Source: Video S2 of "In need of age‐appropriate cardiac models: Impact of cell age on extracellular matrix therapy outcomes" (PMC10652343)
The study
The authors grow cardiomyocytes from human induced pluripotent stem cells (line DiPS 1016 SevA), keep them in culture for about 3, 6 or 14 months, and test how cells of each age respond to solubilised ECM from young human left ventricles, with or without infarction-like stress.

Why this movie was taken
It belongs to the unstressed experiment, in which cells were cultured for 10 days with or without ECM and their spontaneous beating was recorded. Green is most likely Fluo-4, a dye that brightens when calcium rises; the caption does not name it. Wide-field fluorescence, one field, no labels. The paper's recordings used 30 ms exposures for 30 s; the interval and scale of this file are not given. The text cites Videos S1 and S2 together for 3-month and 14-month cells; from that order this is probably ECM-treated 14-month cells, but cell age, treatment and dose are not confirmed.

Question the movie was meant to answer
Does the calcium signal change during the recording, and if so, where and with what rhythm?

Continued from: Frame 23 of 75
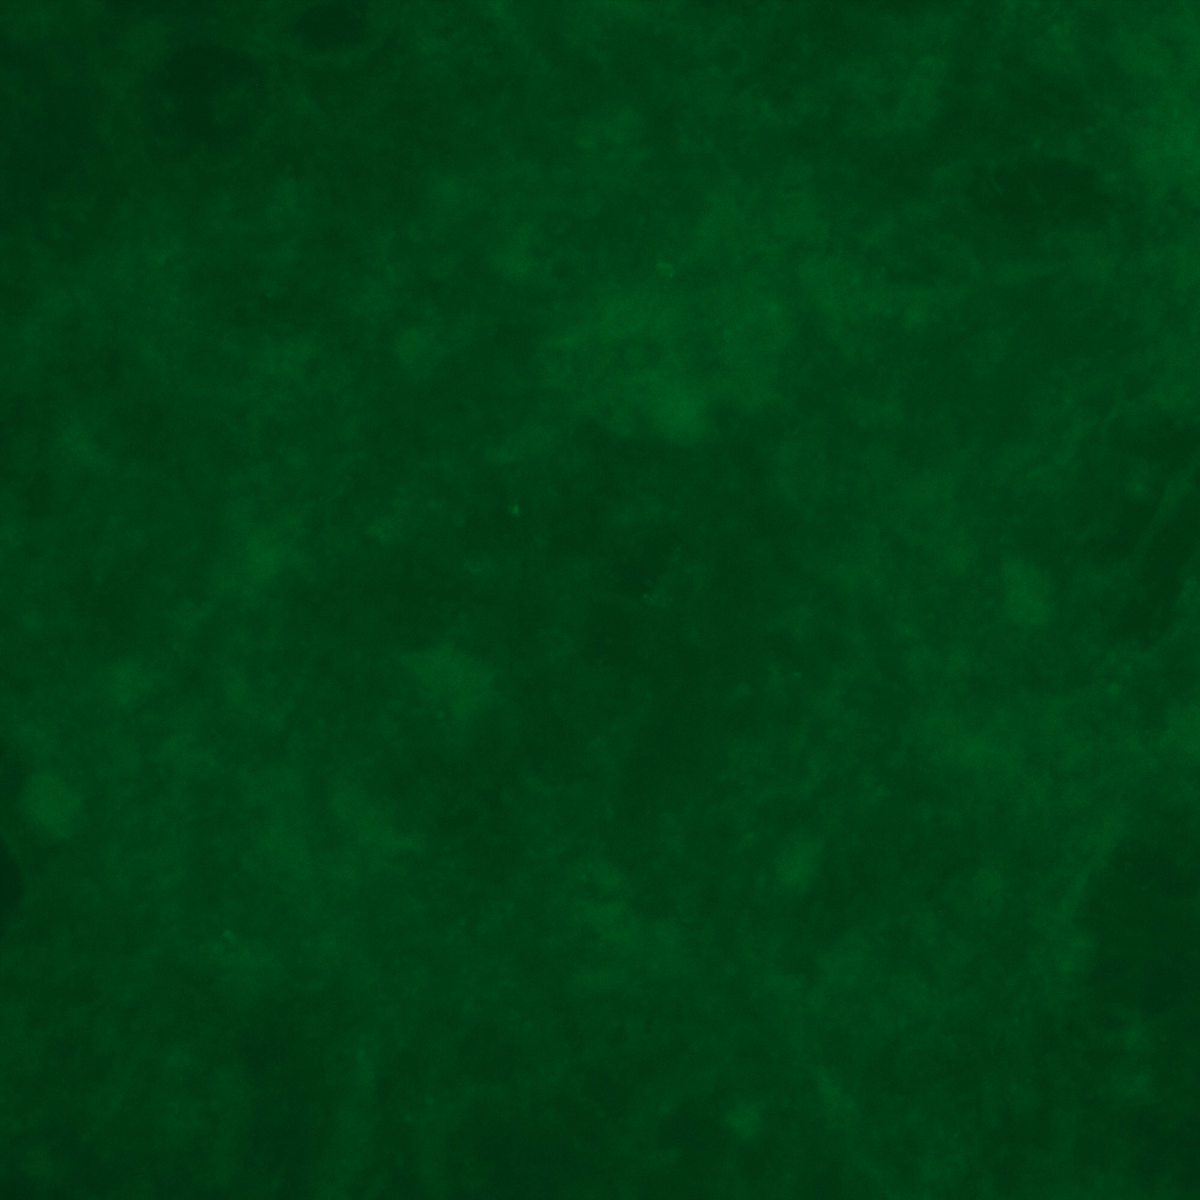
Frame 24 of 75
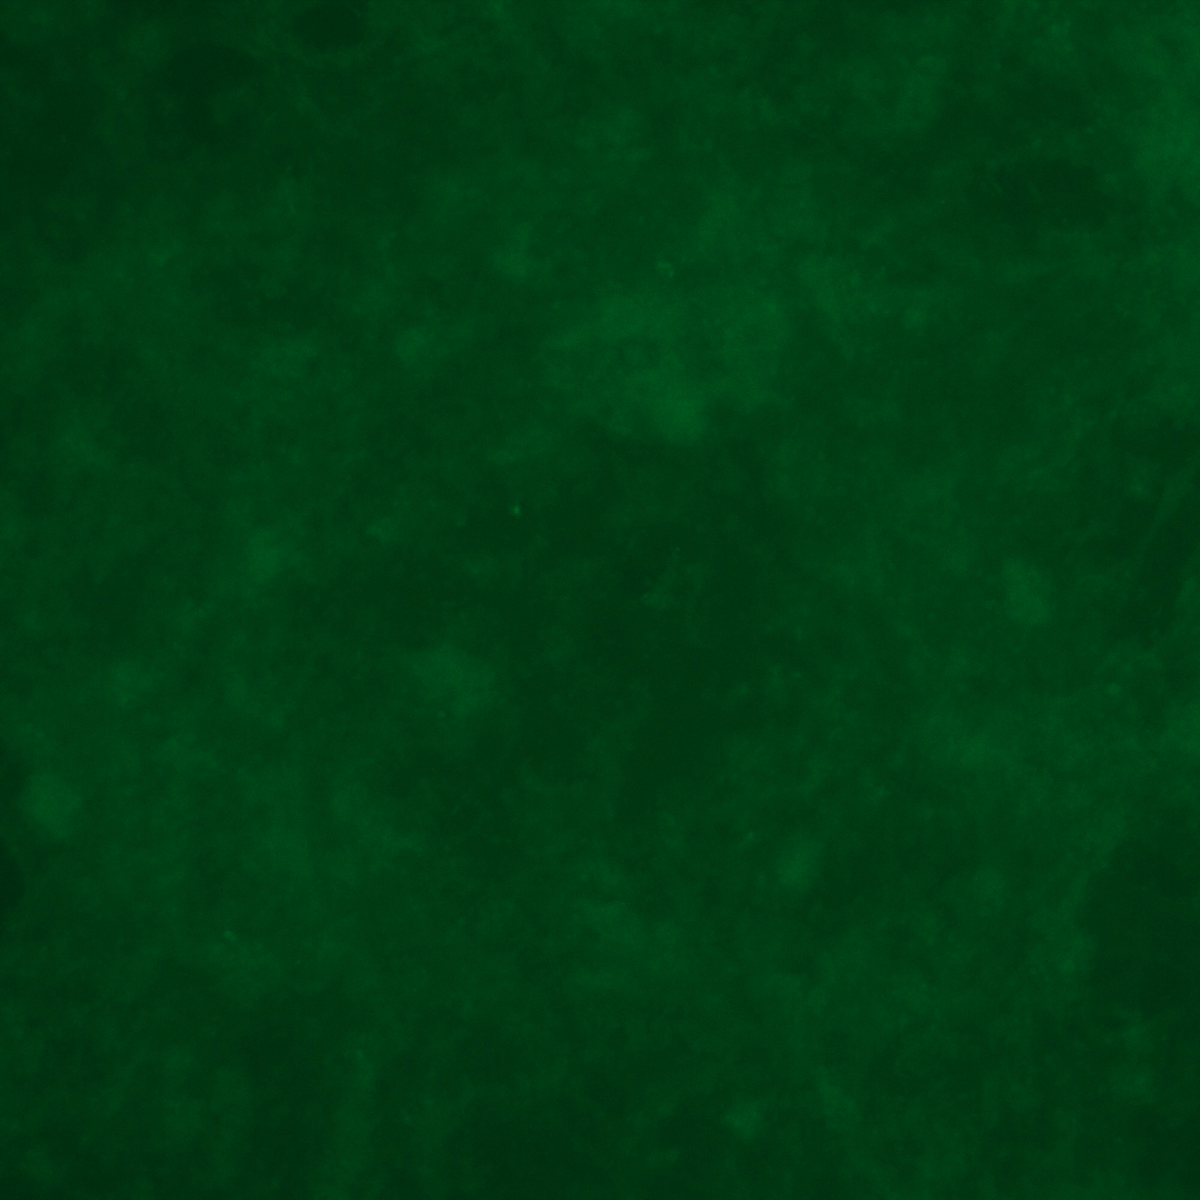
The sheet is finishing its fifth recovery, with cytosolic calcium probably still falling as SERCA and the sodium-calcium exchanger remove what remains. The dye signal falls by about 4% from frame 23 to frame 24, across the whole field, and the fixed bright patches stay in place and lose about as much as the cells around them. The step has the same size as at this stage of the first and third recoveries. Fine structures return almost to their resting positions and the strands near the right edge soften again, so the sheet has probably relaxed.

Five transients have now reached a similar dim state three frames after their rise, with no sign at this sampling that recovery is slowing or becoming patchy. No region re-brightens and no wave enters, so the sixth beat, expected at frame 25 or 26, has not begun.

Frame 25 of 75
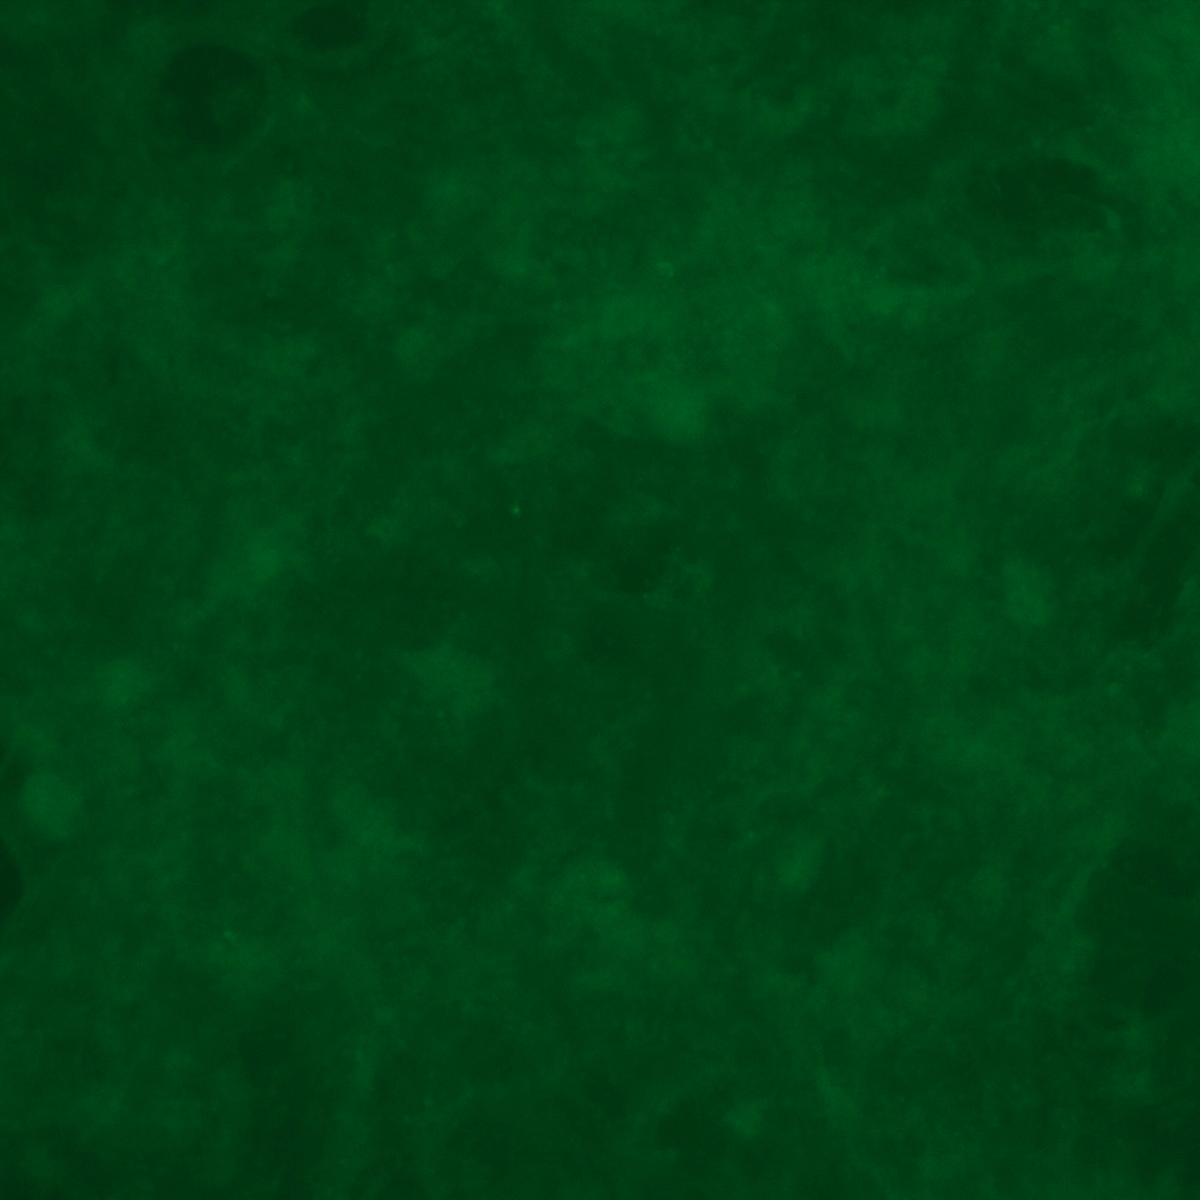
The sheet starts its sixth calcium transient, at the earlier of the two frames predicted. Between frames 24 and 25 the dye signal rises by about 9% across the field, including the cells between the fixed bright patches, with no wavefront, so the cells again probably release sarcoplasmic reticulum calcium almost together. The broad dark area near the lower right edge gains only about half as much as the rest of the sheet, which fits a gap, thin region or non-firing cells, lit partly by their neighbours, better than a lamp change.

The large oval islands and the gap at the left edge sharpen again, and the faint oval in the upper right returns, as expected if the cells around them brighten more than they do. Fine structures have only begun to move.

The sampled rises are now four, five, four, five and four frames apart. A steady beat of about 4.3 to 4.6 frames explains all five intervals and puts the next rise at frame 29 or 30. Frame 25 may not be the peak.

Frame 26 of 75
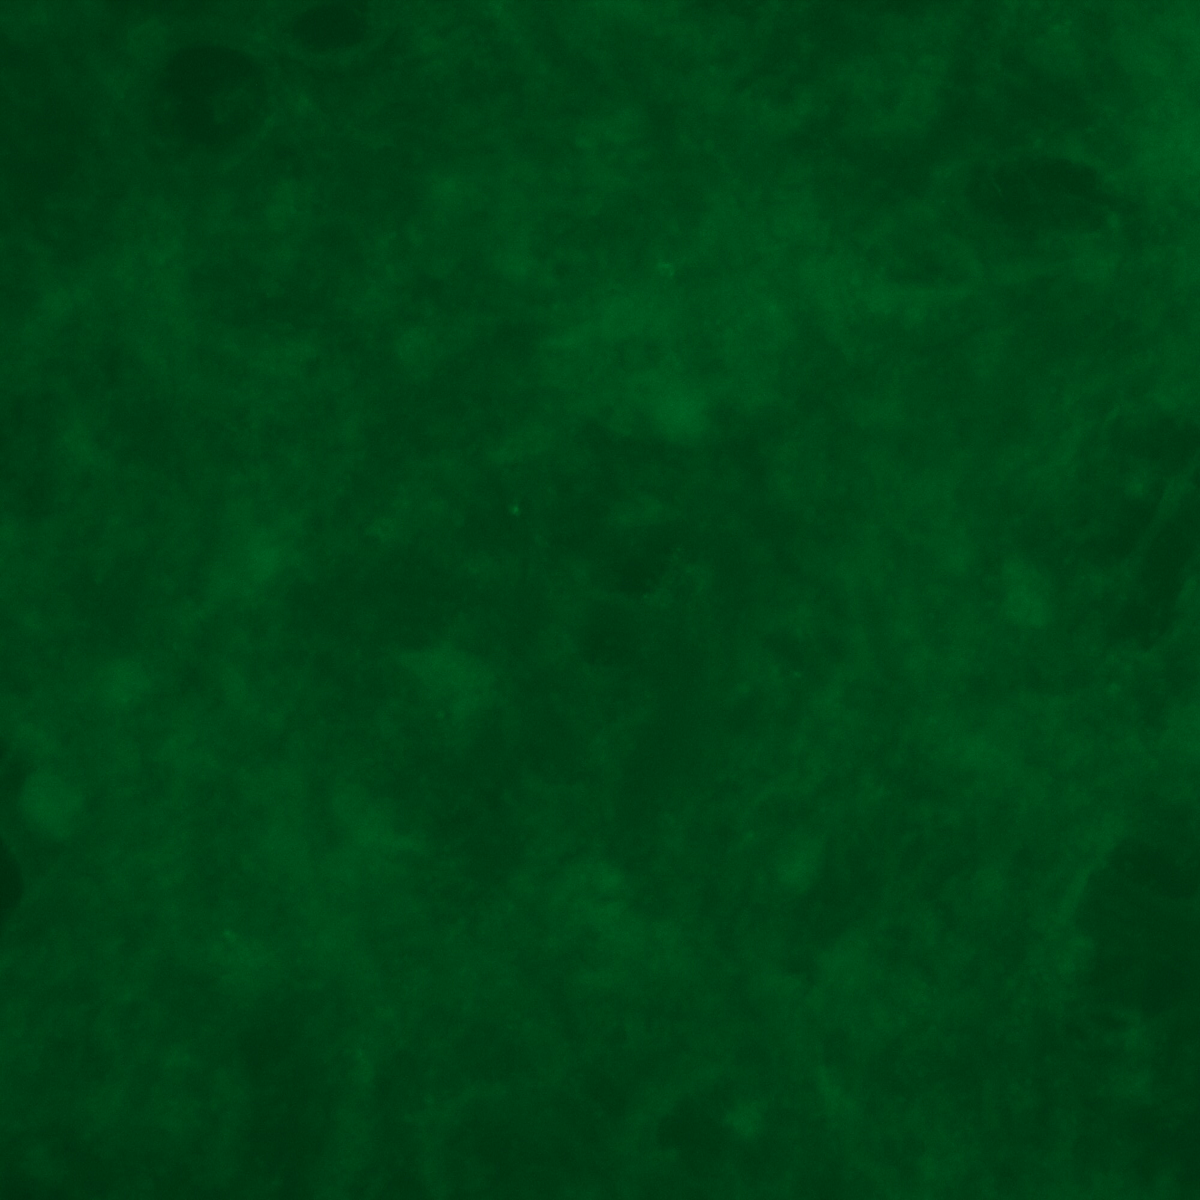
The sheet reaches the top of its sixth transient while contraction continues to develop. The dye signal rises by a further 2% or so from frame 25 to frame 26, in almost every part of the field and slightly more in the fixed bright patches, so frame 25 caught the upstroke just before its sampled peak. No wavefront appears. The second and fourth beats did the same, as expected if every other beat is sampled about half a frame earlier in its cycle.

The large oval islands keep the borders they gained at frame 25, while the faint oval below the upper-right island softens slightly. The clearer change is mechanical: fine structures move about as far again as they had at frame 25, although most of the calcium rise is already over. Movement growing this late suggests that it does not set the signal. It also fits force lagging calcium; in other stem-cell-derived cardiomyocytes imaged with Fluo-4, contraction started only after calcium had begun to rise [PMC5754453]. Two samples cannot measure the delay.

Earlier beats predict a clearer fall at frame 27.

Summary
The cardiomyocyte sheet beats spontaneously. In cardiomyocytes generally, excitation triggers calcium release from the sarcoplasmic reticulum, calcium drives contraction, and SERCA and the sodium-calcium exchanger then remove it. The notes follow frames 1 to 26 of 75. The sheet starts late in recovery from an earlier beat, then shows six transients, first seen rising at frames 3, 7, 12, 16, 21 and 25. Each lifts the dye signal by about 9 to 11% within one frame interval. The first, third and fifth then hold nearly level for a frame; the second, fourth and sixth climb 1 to 2% more. The first five return to a similar dim state three frames after the rise. No wavefront crosses, so the cells fire almost together at this sampling, probably through gap-junction coupling, although the pacemaker was not located. The sheet also contracts: fine structures shift sideways by roughly a thousandth of the field's width at most, furthest one frame after each rise is first seen. Beyond the notes, eleven more transients follow to frame 75, and the signal drifts down slowly, as bleaching would.

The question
Yes, the dye signal changes repeatedly. It rises across the whole field, most right of centre and toward the lower left, and about half as much in the oval islands and the lower-right dark area. Compare low frames 11 and 20 with high frames 12 and 21. The sampled intervals are 4, 5, 4, 5 and 4 frames, consistent with one steady beat of about 4.3 to 4.6 frames; the mean over the whole file is about 4.5. The rate in beats per minute is unknown because the frame interval is not given; if the 75 frames span the paper's 30 s, it would be about 33 per minute. Sparse sampling could disguise a faster rhythm. Small irregularities, fast waves and depth movement remain unresolved, as do cell age and any ECM effect.

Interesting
First, the dark ovals gain about half as much signal as their neighbours, and their outlines sharpen and fade with the calcium signal rather than with the movement. They may be gaps, thin areas or non-firing cells, lit partly by active neighbours. I am fairly sure they respond weakly, but unsure what they are. Troponin T, vimentin and nuclear staining of the same field, with confocal calcium imaging, would tell.

Second, contraction lags calcium: movement is greatest one frame after each rise is first seen and still large when about half of the signal rise is gone (for example frames 7 to 9). Confidence in the order is moderate to high; the delay itself is poorly sampled. Contraction starting after calcium has been reported in other stem-cell-derived cardiomyocytes [PMC5754453]. Fast calcium and motion recordings, repeated with a myosin inhibitor such as blebbistatin, would separate calcium from movement.

Third, recovery fills most of each cycle, leaving little time at rest. This could mean slow calcium removal, slow dye unbinding, or simply a fast rhythm. In the paper's Video S1 the rises come 15 or 16 frames apart and the signal flattens between them, yet its recovery takes more frames, not fewer. That favours a faster rhythm here if the two files share a frame interval, which is not stated; confidence is low. Ratiometric imaging at high speed under fixed pacing, with caffeine-evoked release and SERCA inhibition, would measure clearance and its routes.

